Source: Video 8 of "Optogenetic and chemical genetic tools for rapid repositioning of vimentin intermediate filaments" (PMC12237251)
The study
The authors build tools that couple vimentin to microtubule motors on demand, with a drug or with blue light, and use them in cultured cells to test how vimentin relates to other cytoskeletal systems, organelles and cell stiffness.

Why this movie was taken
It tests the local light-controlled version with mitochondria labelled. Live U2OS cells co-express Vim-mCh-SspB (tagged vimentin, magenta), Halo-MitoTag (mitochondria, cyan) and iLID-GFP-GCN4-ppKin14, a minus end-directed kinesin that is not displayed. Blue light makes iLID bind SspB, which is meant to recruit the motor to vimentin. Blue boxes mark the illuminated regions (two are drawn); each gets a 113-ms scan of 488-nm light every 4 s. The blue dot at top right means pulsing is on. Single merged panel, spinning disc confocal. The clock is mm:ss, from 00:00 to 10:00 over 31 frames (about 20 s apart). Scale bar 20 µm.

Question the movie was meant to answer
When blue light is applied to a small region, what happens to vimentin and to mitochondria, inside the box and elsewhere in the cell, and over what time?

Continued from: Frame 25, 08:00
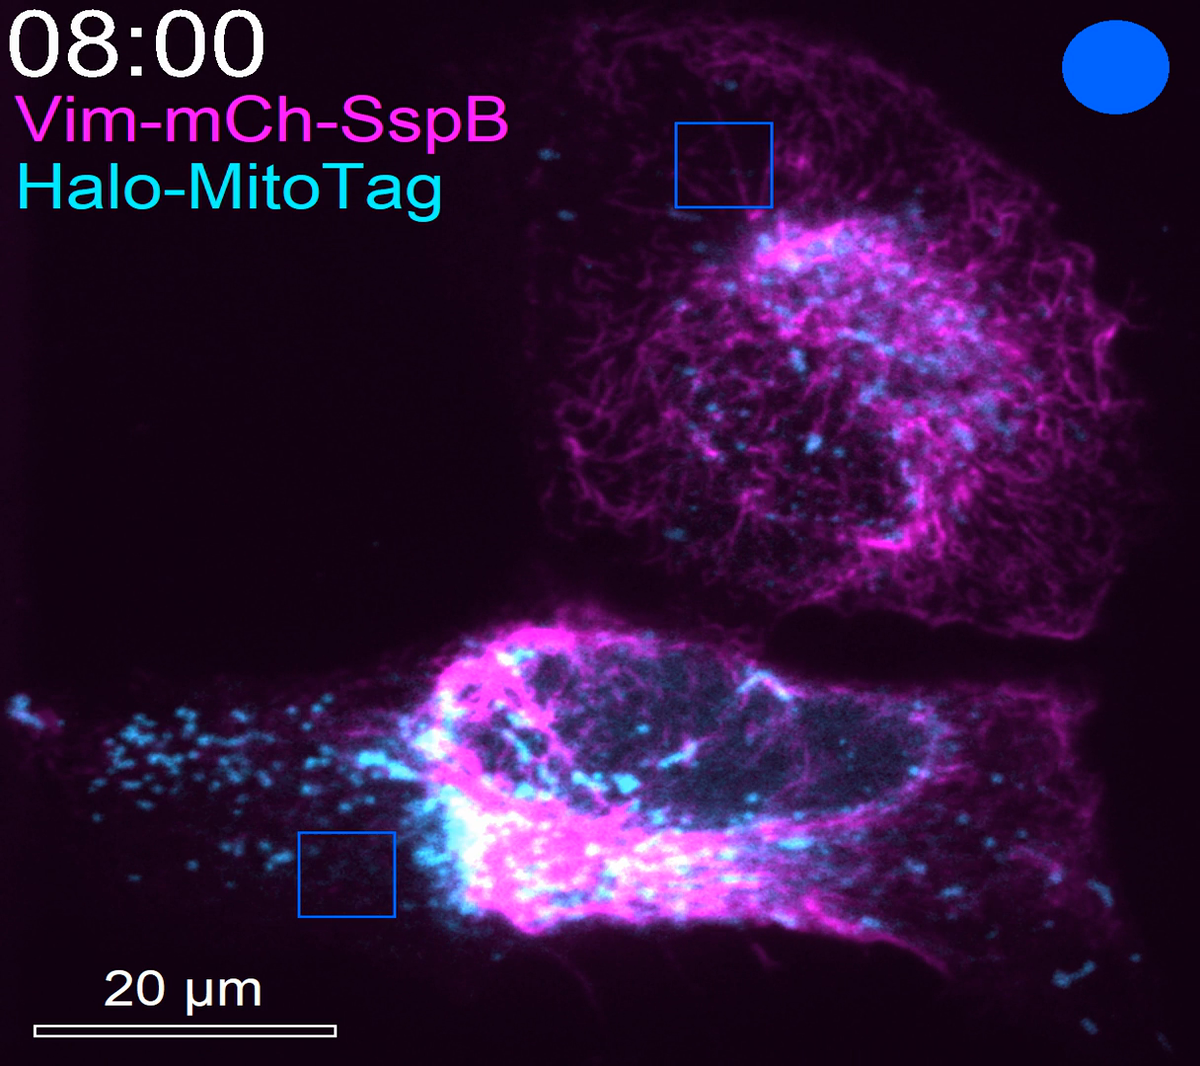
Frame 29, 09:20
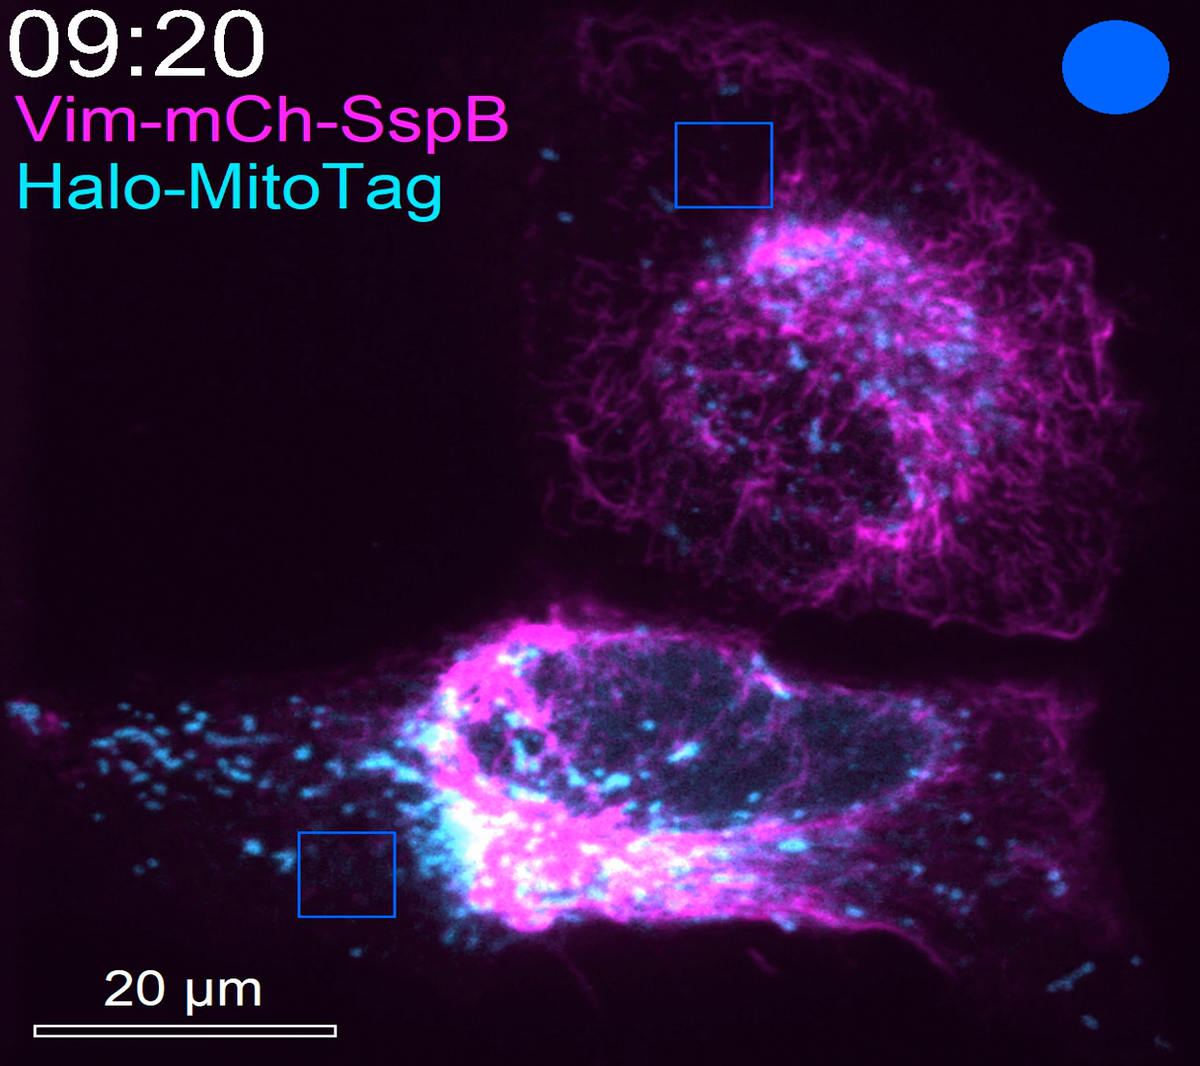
Both cells are now mostly holding their new vimentin arrangement, so pulling and resistance are probably close to balanced. In the upper cell, the last oblique strands in the box have broken up into faint remnants, meaning slow clearing has continued. The cap keeps its place against the nucleus, and vimentin farther out remains a spread mesh after more than nine minutes, so that cell's response is still regional. The lower cell's front stays put, and the network behind it now slides half a micrometre or less, far slower than before.

Mitochondria keep moving around this nearly static vimentin. A small one beside the upper box remains there, angled toward the periphery, rather than joining the cap. In the lower cell's process, mitochondria remain a mixture of dots and short dashes averaging about 1 µm, so the earlier shortening has levelled off without clear recovery or worsening. The rod over the lower nucleus is shorter again, so its earlier lengthening was more likely tilting through the focal plane than lasting fusion.

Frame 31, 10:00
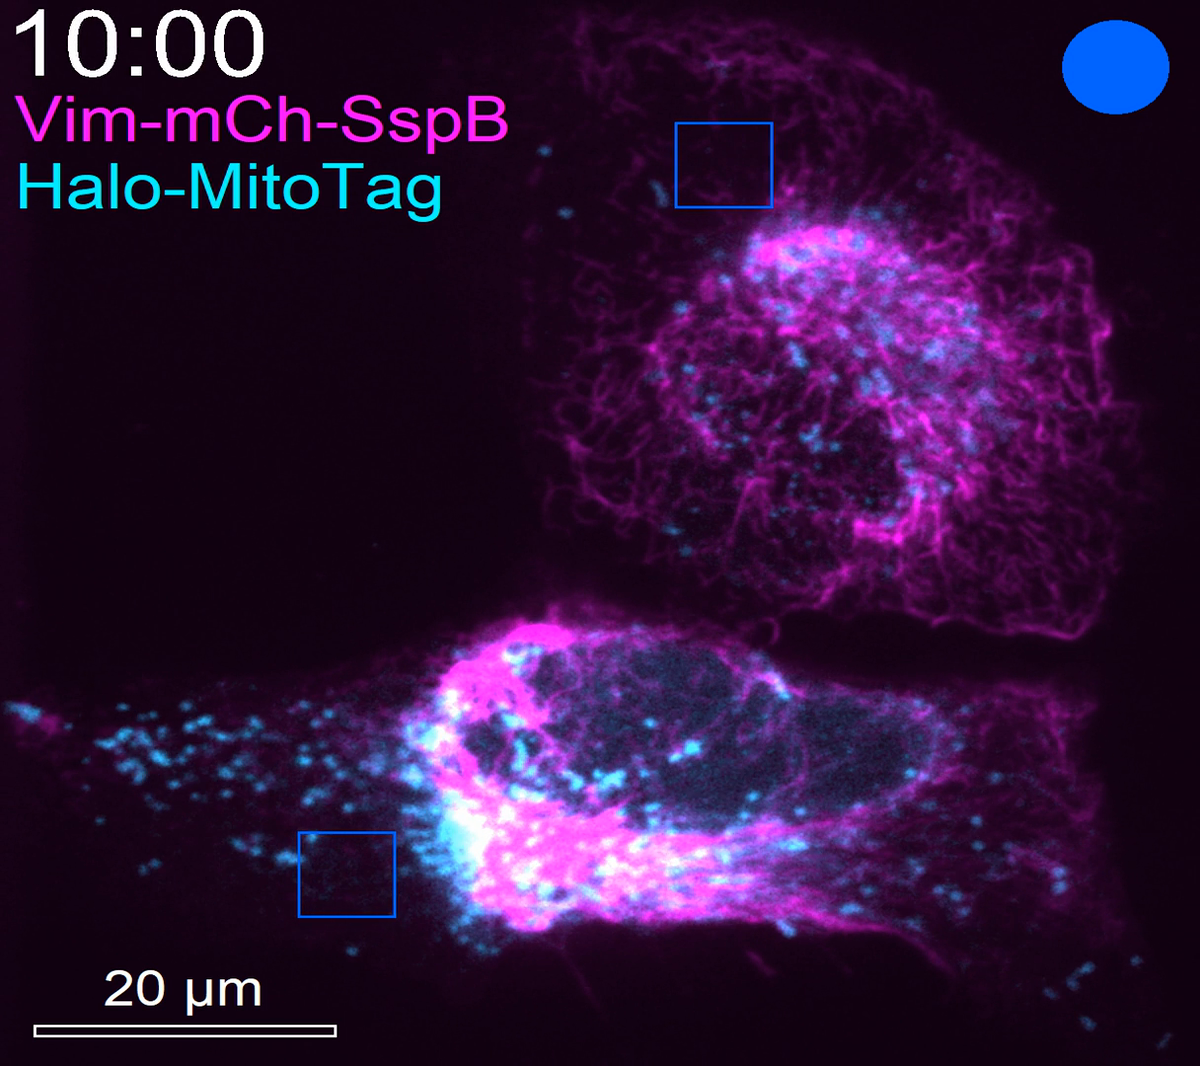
A few mitochondria in the lower cell pinch or separate while vimentin stays still. Between 09:40 and 10:00, an elongated mitochondrion at the far lower edge splits into separate pieces, the rod over the nucleus narrows into two unequal lobes, and a dash in the process becomes a row of dots. Vimentin stays sharp, so a focus shift is less likely. These events lie well apart, which argues against local pulling at the box; light stress, calcium or ordinary fission are all possible. They are individual events: mitochondria in the process are on average no shorter than over the past minute. Beading and true fission look alike here.

The vimentin front and the upper cell's cap hold, both boxes stay nearly empty, and the upper cell's distant mesh remains spread. Overall, ppKin14 recruitment probably cleared most of the lower box within about three minutes and the upper one more slowly. The lower cell's network contracted from both sides, with unlit vimentin and its mitochondria moving toward the illuminated side. Mitochondria in the vimentin-poor process mostly kept their places, suggesting coupling that depends on the local network.

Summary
Vimentin filaments form a connected cytoplasmic network. Blue light is meant to attach ppKin14 to vimentin inside each box and so pull filaments along microtubules toward their minus ends. In the lower cell, boxed vimentin held for about a minute, began to fall at 01:20, halved by 02:00 and levelled off near 04:00, while adjoining network compacted into a front that then slowed. At the same time the juxtanuclear mass and unlit network on the far side slid about 9 to 10 µm toward the front, fastest between 01:20 and 04:00 and almost still by 09:20, though the cell's far margin stayed put. The network therefore contracted from both sides. The upper cell responded more slowly: its box halved at about 04:20, a cap grew against the nucleus by 05:20, and only remnants were left by 09:20. Slowing probably reflects fewer filaments left to capture and rising resistance. Lower-cell mitochondria in the box and in the sliding mass moved with vimentin and rimmed the front, but those in the vimentin-poor process mostly stayed and shortened between 05:20 and 08:00. The upper cell's mitochondrial cluster drew inward by a few micrometres at its outer edge, although its peripheral vimentin stayed spread.

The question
The movie answers partly. Vimentin mostly leaves the lower box within about three to four minutes and the upper box over about nine (05:20, 08:00, 10:00), accumulating on the nuclear side. Mitochondria leave the lower box on the same time course, within the 20-second sampling, while the process keeps many (05:20, 10:00). The upper box began with few, so it tests co-movement weakly. Elsewhere, most upper-cell mesh remains spread, but in the lower cell the effect spans most of the dense network, and mitochondria there travel with it. With no pre-light period, motor-free control or displayed motor, this movie cannot prove light-driven causation or fully separate dragging from mitochondrial motility. In another cell of the same study, vimentin rearranged slowly for five minutes before whole-cell light and more than twice as much in the first minute of light, which supports light as the trigger.

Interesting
1. Unlit vimentin in the lower cell moves toward the illuminated side. The motion is certain, its cause is not: the minus ends may lie near the front, tension may shorten a connected network, or activated motor may spread from the box. Test: label microtubules, the centrosome and the motor, and cut the network between box and mass by laser.

2. Mitochondria in the lower cell's process change from tubules averaging about 2 µm (02:40, 05:20) to dots and short dashes of about 1 µm (08:00, 10:00). This could be fission or beading from light stress, calcium or lost vimentin support. The shape change is fairly certain, its cause is not. Test: illuminate cells without motor, track matrix continuity by photoactivation, and block Drp1.

3. Mitochondria form a fringe on the peripheral face of the lower cell's vimentin front (05:20–10:00). The dense network may exclude them, or they may trail it on tethers. I am confident of the fringe but not of the mechanism. Test: image microtubules and mitochondria in 3D, with plectin depleted or mitochondrial motors inhibited.

4. Vimentin slides several micrometres over the lower nucleus while that nucleus's far end stays within about a micrometre, and the lower cell's smaller dark zone is covered by the sliding mass. Filaments therefore seem to pass over the nucleus rather than push it, though one optical plane cannot exclude deformation; whether the upper cap covers or dents its nucleus is unclear. Test: label DNA and lamin, acquire z-stacks, and repeat with the LINC complex disrupted.

